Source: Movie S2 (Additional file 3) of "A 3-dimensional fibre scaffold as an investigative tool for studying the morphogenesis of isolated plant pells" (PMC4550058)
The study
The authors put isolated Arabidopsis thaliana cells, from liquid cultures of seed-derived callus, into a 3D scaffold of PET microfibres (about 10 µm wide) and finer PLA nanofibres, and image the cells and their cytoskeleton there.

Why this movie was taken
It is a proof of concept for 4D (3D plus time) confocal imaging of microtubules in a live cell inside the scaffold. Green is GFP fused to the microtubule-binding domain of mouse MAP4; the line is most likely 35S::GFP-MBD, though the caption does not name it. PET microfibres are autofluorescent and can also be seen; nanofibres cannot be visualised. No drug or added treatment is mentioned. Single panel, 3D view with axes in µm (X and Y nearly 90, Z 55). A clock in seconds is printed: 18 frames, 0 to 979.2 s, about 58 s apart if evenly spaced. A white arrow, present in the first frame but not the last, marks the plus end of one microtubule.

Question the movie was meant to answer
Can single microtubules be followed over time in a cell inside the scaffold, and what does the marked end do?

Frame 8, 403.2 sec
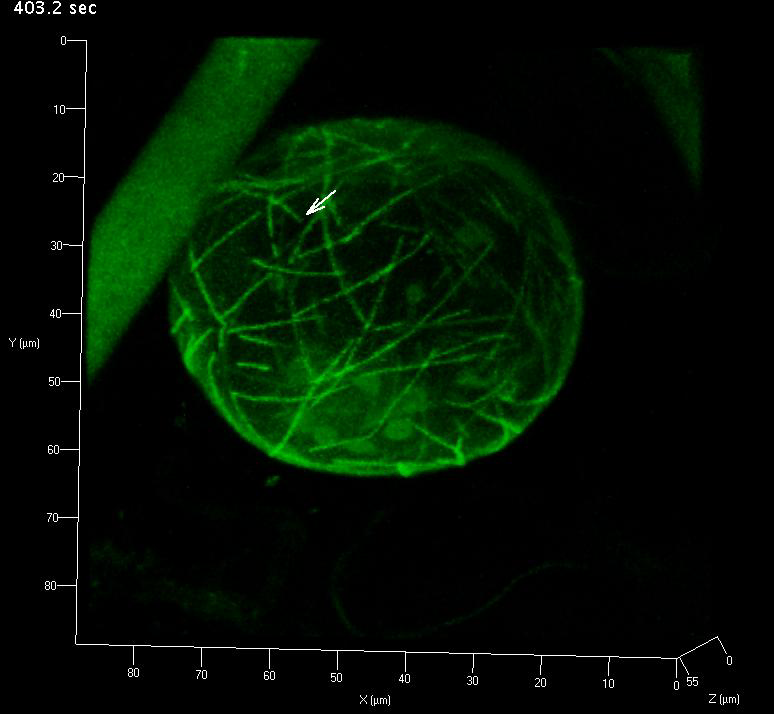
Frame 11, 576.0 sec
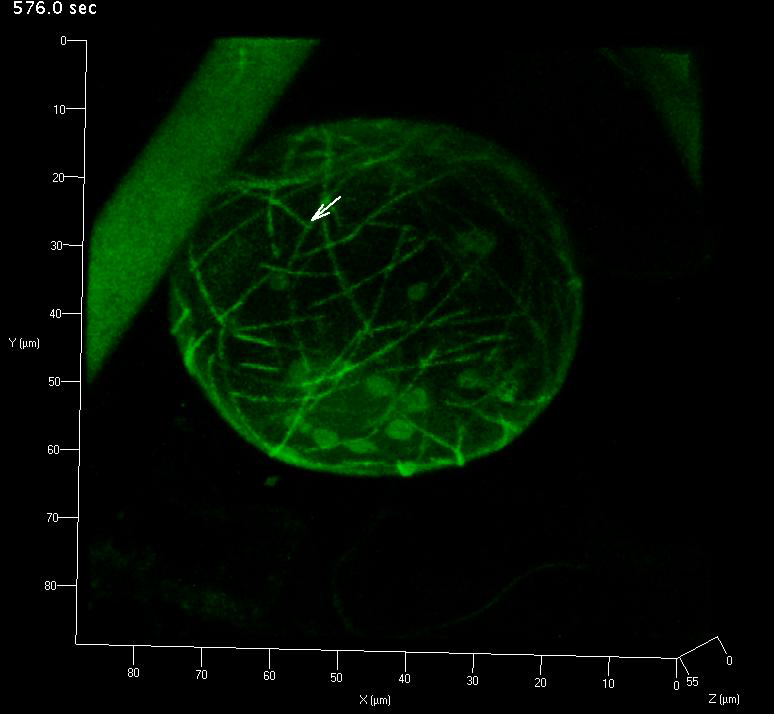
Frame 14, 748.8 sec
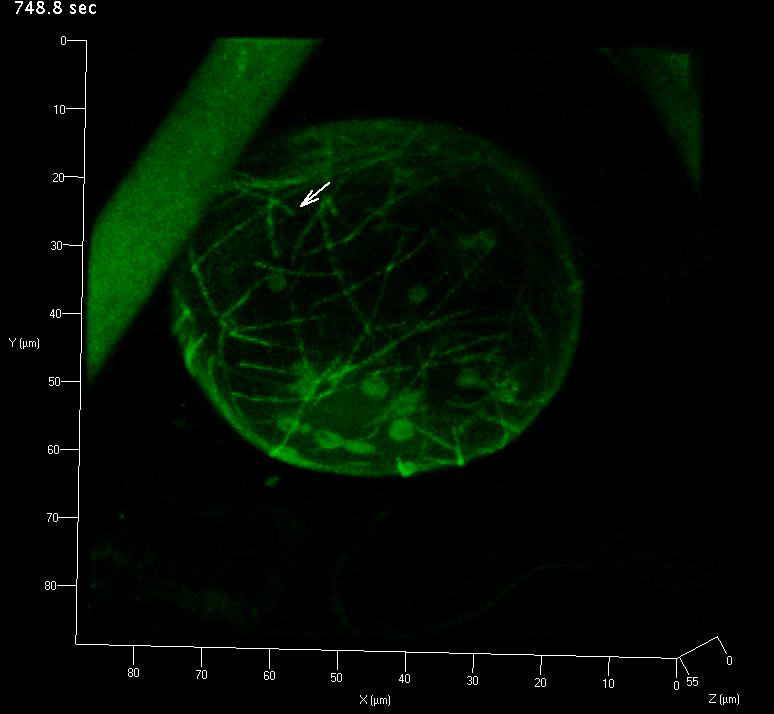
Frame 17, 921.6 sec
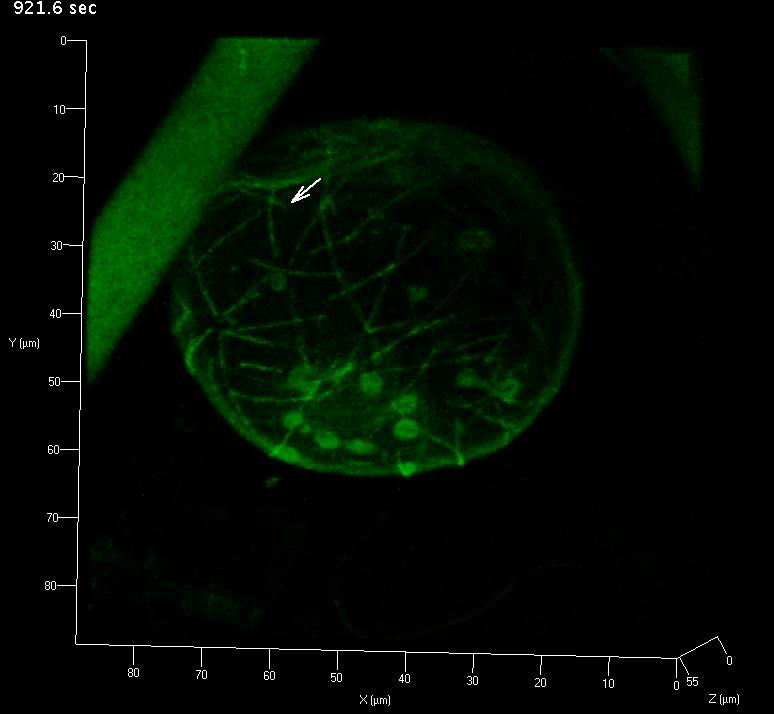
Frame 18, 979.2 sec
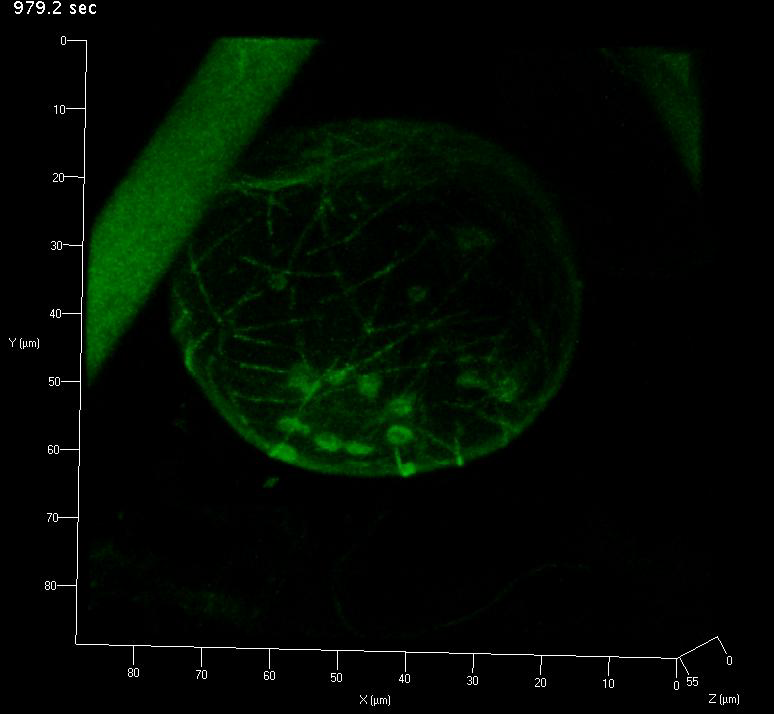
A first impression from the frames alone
A second microtubule end meets a neighbour and seems to hold there for over 600 s. A free end lengthens until it reaches a steep strand at about 345.6 s. The V-shaped vertex then stays in nearly the same place to 979.2 s, with no clear retreat, extension beyond it or turn along the neighbour. The arrowed end also returns to the same contact point after its small retreat and holds for at least 173 s. Encounters are usually expected to end in crossover, bundling or catastrophe, so two long terminal contacts could point to a stabilised tip-to-side state, from crosslinking by the MAP4 domain or capture by another protein. It also weakens the idea that contact alone triggered the arrowed catastrophe. Brief shrinkage and regrowth between frames cannot be excluded.

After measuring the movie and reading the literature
Slow microtubule tips pause where they meet neighbours
In one plant cell, three of four slowly growing microtubule tips that reached a neighbour shrank back after minutes of contact; the fourth, the one reported to hold for over ten minutes, was never caught shrinking but may have grown across, so a special locked contact is not shown.

First, what is missing: fast imaging, a tubulin reporter and polarity markers are all needed to show a stabilised contact, and none exists here. Everything below is one cell, four encounters.

The reported tip, A, is real. It grows as a free end at 0.61 um/min and reaches the steep strand by frame 7. The stage does not drift. The meeting point stays put to 0.1-0.2 um, and A's last micrometre is intact in 12 of 12 later frames. So far the first reader is right.

Two points change the picture. First, the site is not a simple V. A second tip, B, arrives at the same strand at almost the same time and repeatedly leaves and returns. Second, faint signal lies straight ahead of A from about frame 11, clearest in 13 and 15-17, at the expected angle and absent in 7-9. This is suggestive, not proven: 2.8% of random positions match it in frames 15-17, but 10% in 13-14 and 27% in 18. The secure pause is therefore about 170-290 s; whether A then held or crossed cannot be decided.

Counting the other measured encounters speaks against a lock. The arrowed tip holds at least 173 s, then shrinks. A further tip, C, touches a crossing in frames 8-10 and is gone in 11. With B, 3 of 4 tips retreat; only A is not caught doing so.

Contact, pause and retreat is what published work describes as encounter pausing: 91.7% of encounter catastrophes in Arabidopsis epidermis follow a pause, mean 19 s, maximum 80 s. The long arrowed contact therefore does not weaken the idea that contact leads to catastrophe. Contacts here look longer, but the three measured tips grow at only about 0.6-0.8 um/min, against 7.4 for wild-type plus ends and 1.1 for minus ends. That slow tips pause longer is my inference. Polarity, reporter, cell type, temperature and light dose are untested causes. Some ends are static all movie while others still move late, so stillness is neither special to contacts nor a general freeze.

Measurements against me: A never visibly retreats; the vertex outshines a control crossing in frames 17-18; and the extension is near noise.

The source paper only states that growth and catastrophes could be tracked. Its GFP-MBD figures viewed are static, and the other movie has no time axis. What remains new is small: longer apparent contacts in one GFP-MBD cell.

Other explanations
1. Stabilised tip-to-side state (MBD crosslinking or capture). About 7%. For: A's vertex fixed for 12 frames; vertex brightness relative to A's shaft rises to 4.7 in f17 and 6.9 in f18. Against: 3 of 4 contacts end in retreat; an ordinary crossing at (391,267) is comparable or brighter until f16, though not in f17-18.

2. Shrinkage and regrowth of A hidden between frames, without crossing. About 15%. For: B and the arrowed tip both do it. Against: none caught in 12 samples.

3. A fixed cortical obstacle or anchor at the vertex stopping both A and B. About 8%. For: two tips stop at nearly one point. Against: the strand itself is a sufficient barrier; not separable.

4. Artefact (projection, bleaching, one bent microtubule). About 5%. A and B are separate free ends in f1-5 and there is no drift. Depth was not measured. A global freeze is not seen: other ends still move late, e.g. the left end near 255,262 advances in f14-18, though some ends are static all movie.

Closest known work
PMC4715342 (opened) is nearest: Arabidopsis cortical tips pause at a barrier microtubule, then undergo catastrophe or cross; 91.7% of encounter catastrophes follow a pause, mean 19 s, maximum 80 s. Same: pause at contact, then retreat. Differs: GFP-TUB6/EB1b, seedling epidermis, 2-5 s imaging. Left as new: only longer apparent contacts (at least 173 s for the arrowed tip; about 170-290 s for A) in one GFP-MBD cultured cell at 57.6 s sampling.

PMC5443160 (opened passages): end growth rates and crossover severing; used as speed comparison.
PMC10237443 (opened passages): notes that fluorescent MAP fusions may affect microtubule stability and bundling; not about contacts.
PMC3578873 (abstract opening only): MAP65 limits depolymerisation in bundles in vitro; side-to-side, not tip-to-side.
PMC4550058 (source, opened).

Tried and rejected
Automatic end-tracking in a check jumps at gaps and crossings; only clean traces were used. The extension null in a check used biased patches and was replaced by a check, which is weaker than the ratios of a check alone suggest. Flank z-scores in a check are unstable (2 to 11, with f14 only 1.6 and f18 1.4). The rate fit failed in a check after tip A, so B and arrowed rates are hand-calculated. Severing of the steep strand at the vertex (gap in f6) was considered; the strand below is still measurable in f13-17, so it is not claimed. A possible further tip D reaches the vertex from below about f11-12 and fades by f15 (ratio 1.43 to 0.42), but it overlaps the steep strand and is not counted. Vertex brightness was not accepted as a special-junction sign, although in f17-18 it does exceed the control crossing.

